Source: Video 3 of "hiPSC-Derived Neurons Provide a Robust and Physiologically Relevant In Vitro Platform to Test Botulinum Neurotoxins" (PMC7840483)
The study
The authors culture neurons derived from human induced pluripotent stem cells, alone or together with human muscle cells in 96-well plates, to test botulinum neurotoxins. Muscle cell movement is recorded by video-microscopy and quantified with image-analysis software.

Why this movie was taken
It belongs to the contraction recordings. The label in the frames reads "Contractions recording of myotubes monoculture", so these are myotubes made from an immortalized human myoblast line (AB1167c4), grown without motor neurons. The file has no descriptive caption; no drug or toxin is named in the label, and the culture age is probably about 15 days. Single panel, greyscale transmitted light (the methods say phase contrast, 10X), with no fluorescent marker. The methods give one image every 600 ms for 1 min 30 s at 37°C; the file has 81 frames, so how playback maps to real time is unsure. No clock or scale bar is visible in the first and last frames.

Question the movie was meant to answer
Do the myotubes in this culture move during the recording, and if so, where and how often?

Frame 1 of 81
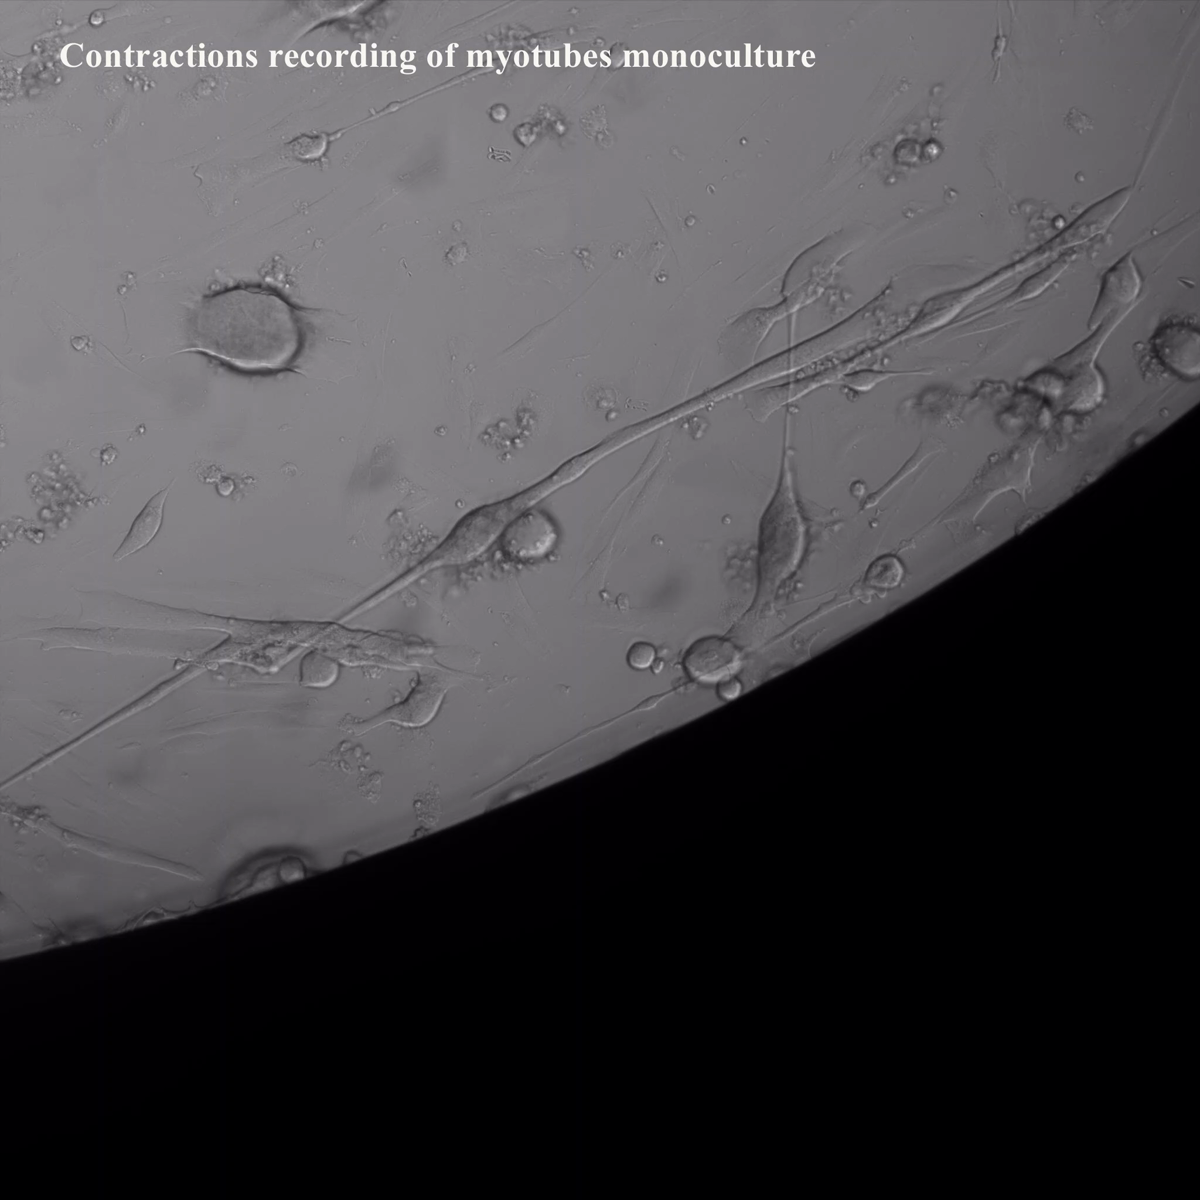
These are human skeletal muscle cells grown without motor neurons. Myoblasts align and fuse into multinucleated myotubes, which build actin-myosin sarcomeres and anchor at their ends to the substrate. In a muscle, acetylcholine from a motor neuron depolarises the fibre, the sarcoplasmic reticulum releases calcium, and the sarcomeres shorten. Here no nerve can supply that trigger, so any twitch would have to start within the muscle cells, for example from unstable membrane potential or spontaneous calcium release; aneural myotubes in other cultures sometimes do this. The recording therefore gives the nerve-free baseline: botulinum toxin blocks transmitter release from nerve endings, so it should silence only nerve-driven movement.

The culture is sparse near the well wall. One very long, slender myotube spans much of the field, with a swelling along its length that probably holds clustered nuclei, and its straightness suggests it is held taut between attachments. A shorter spindle-shaped cell with a fine process stands near the wall, among thin, flat cells that may be unfused myoblasts. Large rounded bodies, probably retracted or detaching myotubes, and granular clusters suggest that some cells have died or lost adhesion. Sarcomeres are not resolved, and a single image cannot show whether any cell is contracting.

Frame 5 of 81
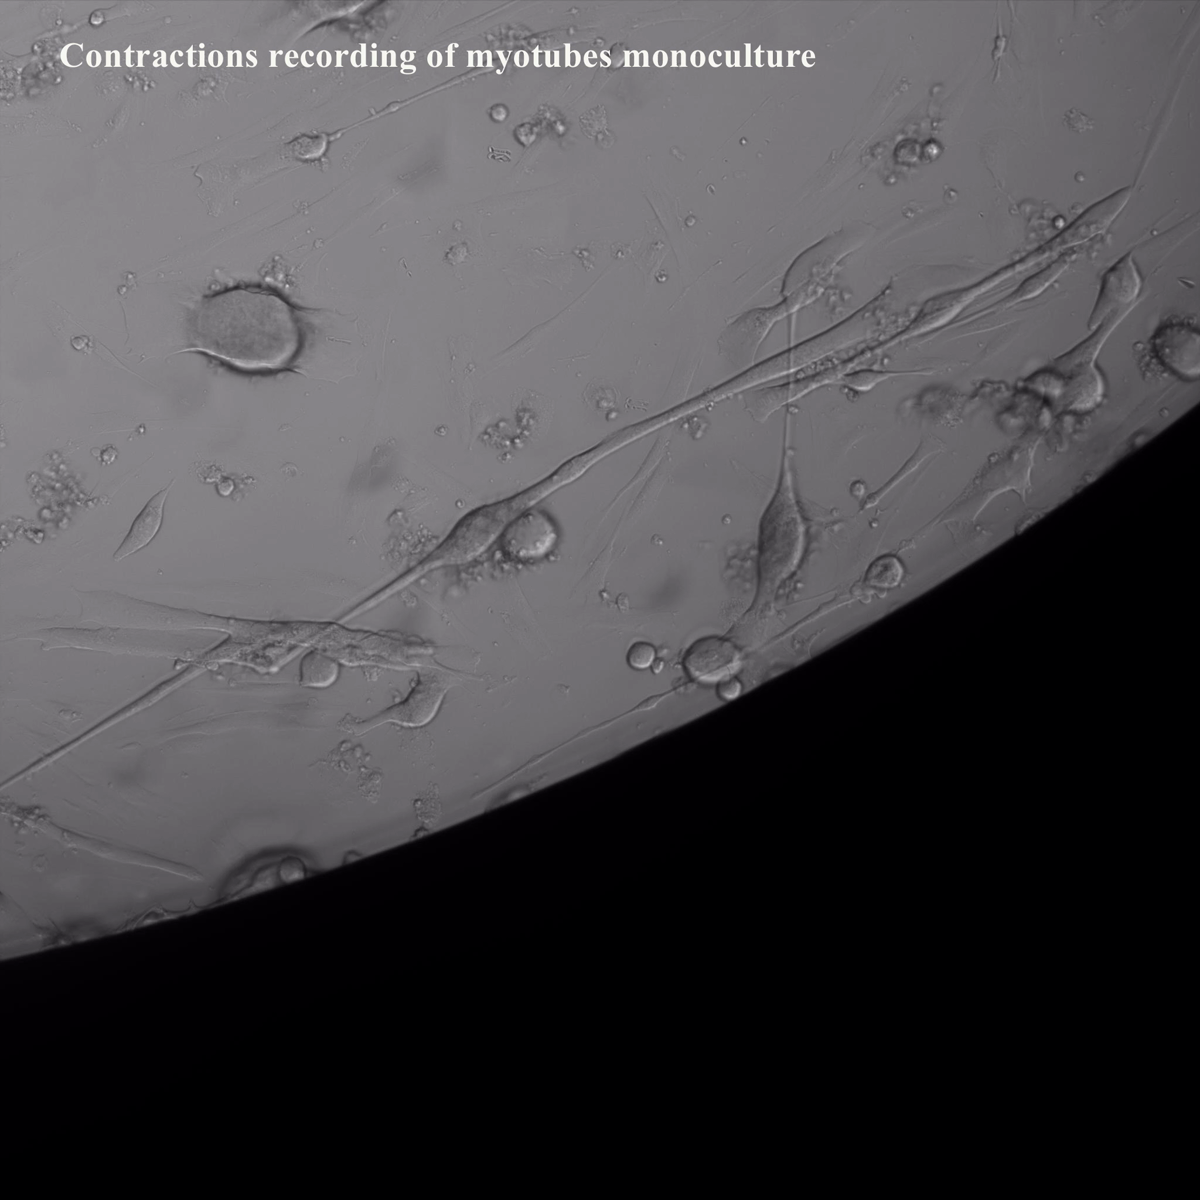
The myotubes stay at rest over these first frames, while a few small cells near the wall are already active. The long myotube keeps its course, and its swelling keeps the same position against the rounded body beside it; a shortening sarcomere array would pull that swelling along the axis or tug on the flat cells it crosses. The spindle-shaped cell and its fine process also hold still. This fits muscle cells whose cytosolic calcium stays too low to engage actin and myosin, as expected without a nerve, although calcium and voltage are not measured here and immature sarcomeres would look the same.

Two lobed, granular bodies between the curved cell and the well wall do change: small bulges on their surfaces grow, flatten and rearrange, and a lobed fringe at the edge of the flat, overlapping cells does the same. They are probably blebbing, as membrane lifts off the actin cortex and cortical myosin pulls it back. In other cells this accompanies apoptosis, but stressed or moving living cells bleb too.

The stretch is only about 2.4 seconds if each frame is one 600 ms image, so infrequent twitches are not excluded.

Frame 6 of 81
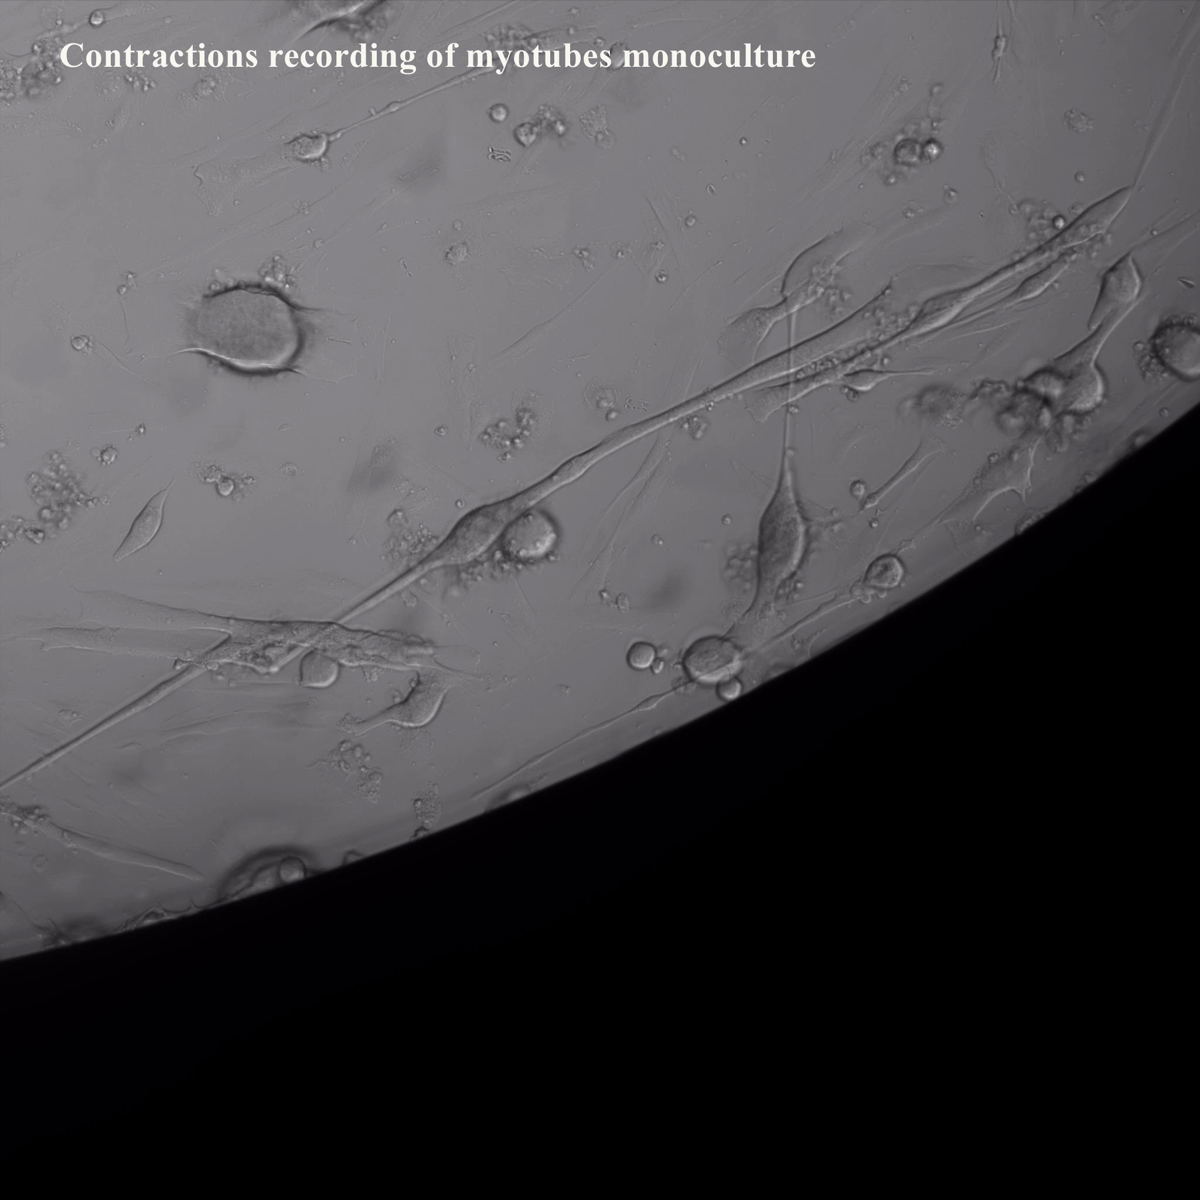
The myotubes remain at rest across this single-image step. The spindle-shaped cell near the well wall keeps its outline and the line of its fine process, and the small rounded cell beside it and the thin, branched flat cell along the wall hold their places. The long myotube's swelling also stays against its rounded neighbour. No shortening is resolved, either in one cell or passed on as a tug to the cells it touches.

A spontaneous calcium release large enough to engage the sarcomeres would probably show as a brief pull toward an attachment point, so this interval adds one more sample without a visible twitch. It does not separate quiet membranes from immature contractile machinery, and at one image per roughly 600 ms, a twitch that began and relaxed between the two images would be missed.

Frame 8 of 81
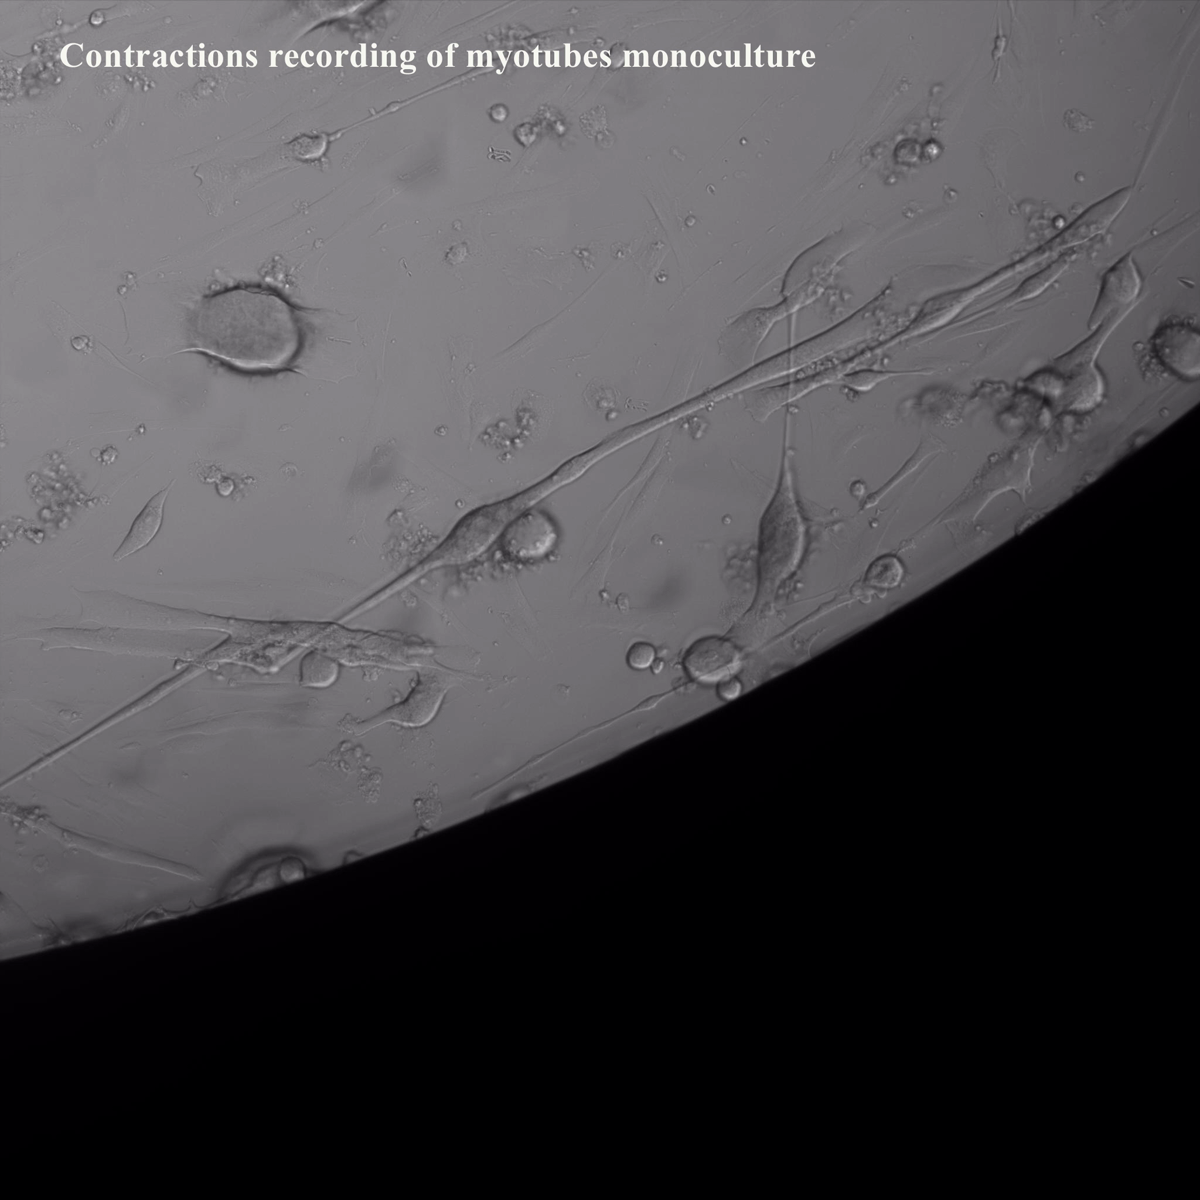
The muscle cells stay at rest over these two further images, and the stillness extends to cells away from the well wall. The large rounded body keeps its outline and the short, tapered strands at its edges, which look like remaining attachments to the substrate. If it is a retracted myotube, as suggested earlier, it is probably still partly anchored, and it neither rounds up further nor detaches here. The small spindle-shaped cell nearby, perhaps an unfused myoblast, also holds its shape and place, though a crawling cell would move too little in about a second to show.

The long myotube still crosses the flat cells along the same line without dragging them, so no shortening is transmitted to its neighbours. The nerve-free baseline remains quiet so far, but eight images cover too little time to exclude rare spontaneous twitches.

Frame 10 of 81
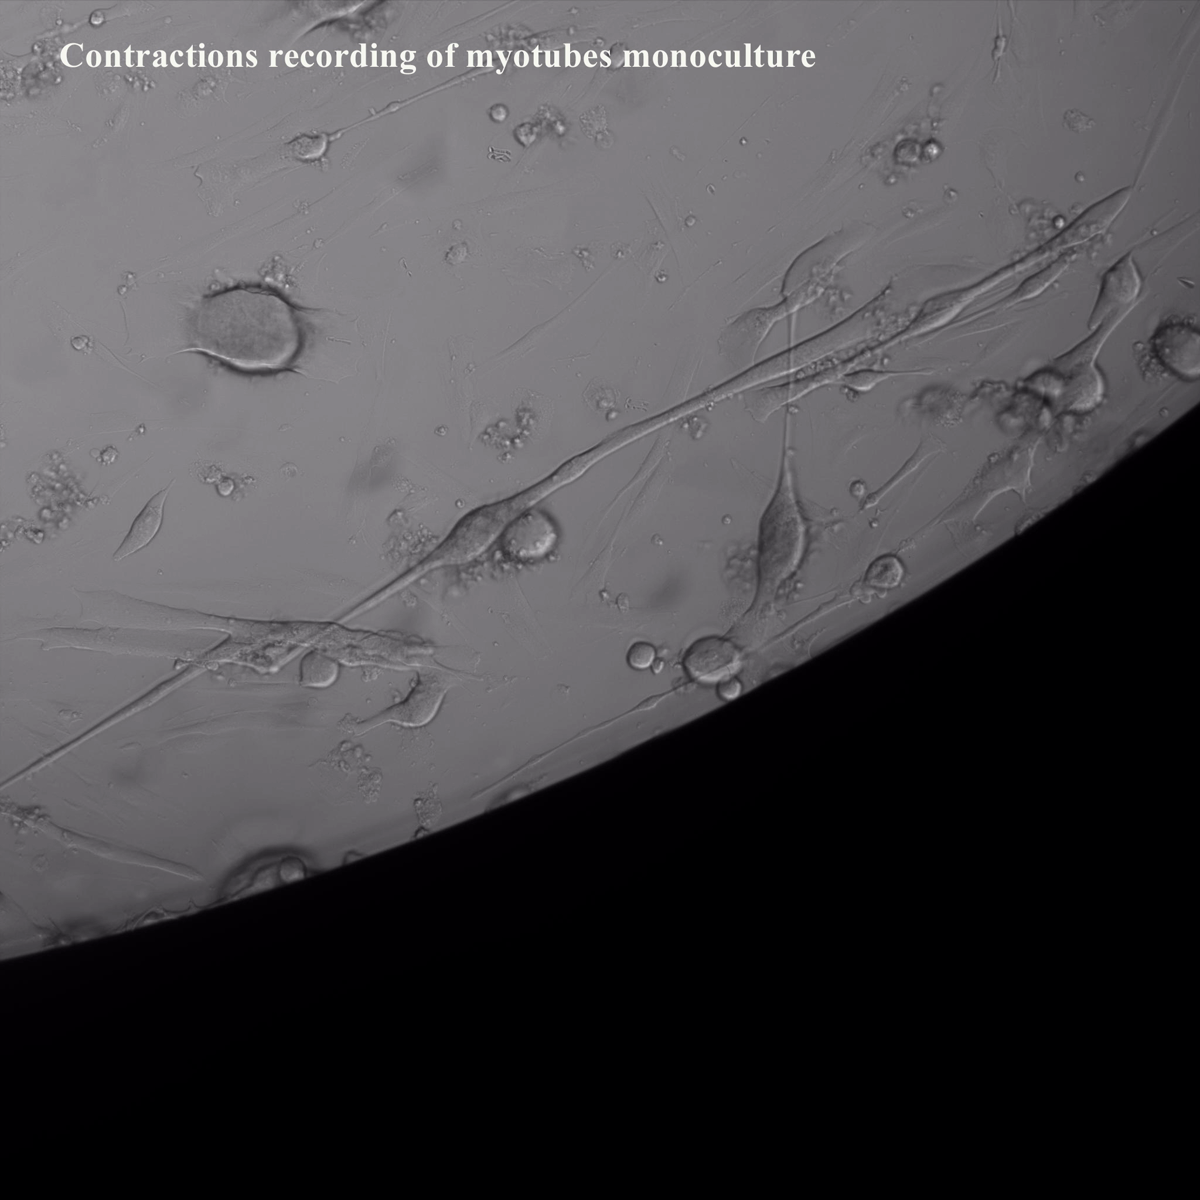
The muscle cells remain at rest through these two further images, with no shortening in any myotube or spindle-shaped cell. The spindle-shaped cell near the well wall is a useful test, because its fine process runs up to and across the long myotube: if the two cells adhere there, a twitch in either should bend or drag the process, yet it stays straight and meets the myotube at the same place. The thin branched cell along the wall and the rounded cell beside it also keep their shapes, so no pull reaches them.

Any steady tension that holds these cells straight is therefore balanced by their attachments, and no calcium-driven contraction is visibly added to it. Over roughly a second this only lengthens the quiet nerve-free baseline; rare spontaneous twitches remain possible.

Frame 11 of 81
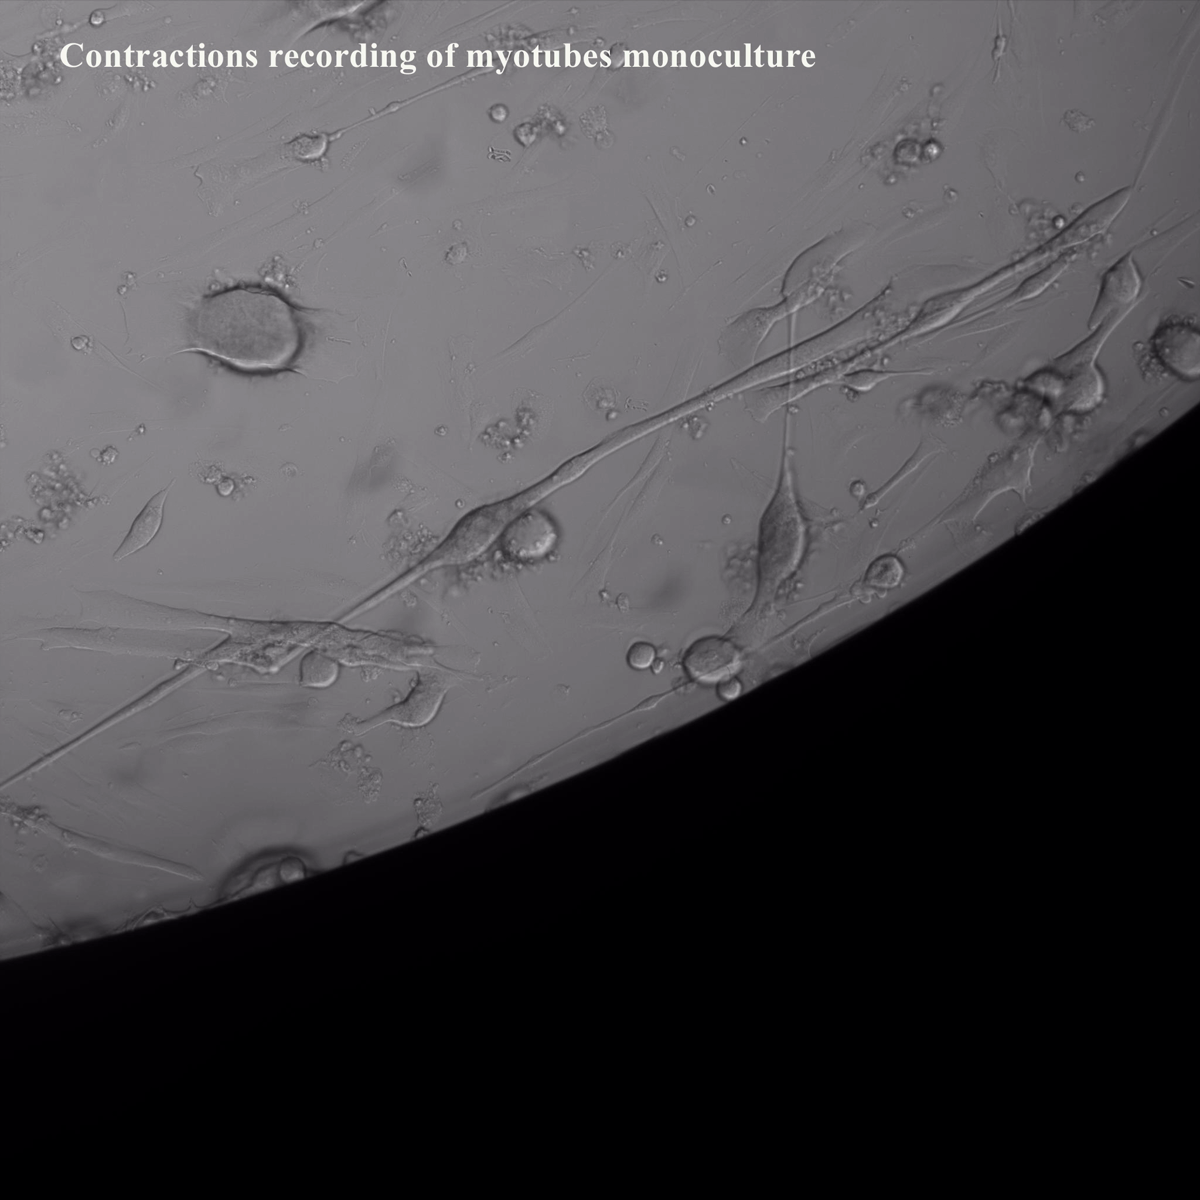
The muscle cells stay at rest across this single-image step, and no myotube shows a twitch. The large rounded body keeps its outline, its tapered edge strands and the faint, thin sheet spread beyond one side. That sheet is probably membrane still adhering to the substrate, which would support the earlier reading of a partly anchored cell, although it could belong to a flat cell underneath. A contraction of the body should pull on the strands or wrinkle the sheet, and neither happens.

Farther from the wall, a small-bodied cell also holds still between its long, thin process and what looks like a broad, flat lamella with a scalloped edge. Remodelling of such an edge by actin normally takes many seconds to minutes, so its stillness over about 0.6 seconds says little about whether the cell is migrating. For contraction, this adds only one more quiet sample to the nerve-free baseline.

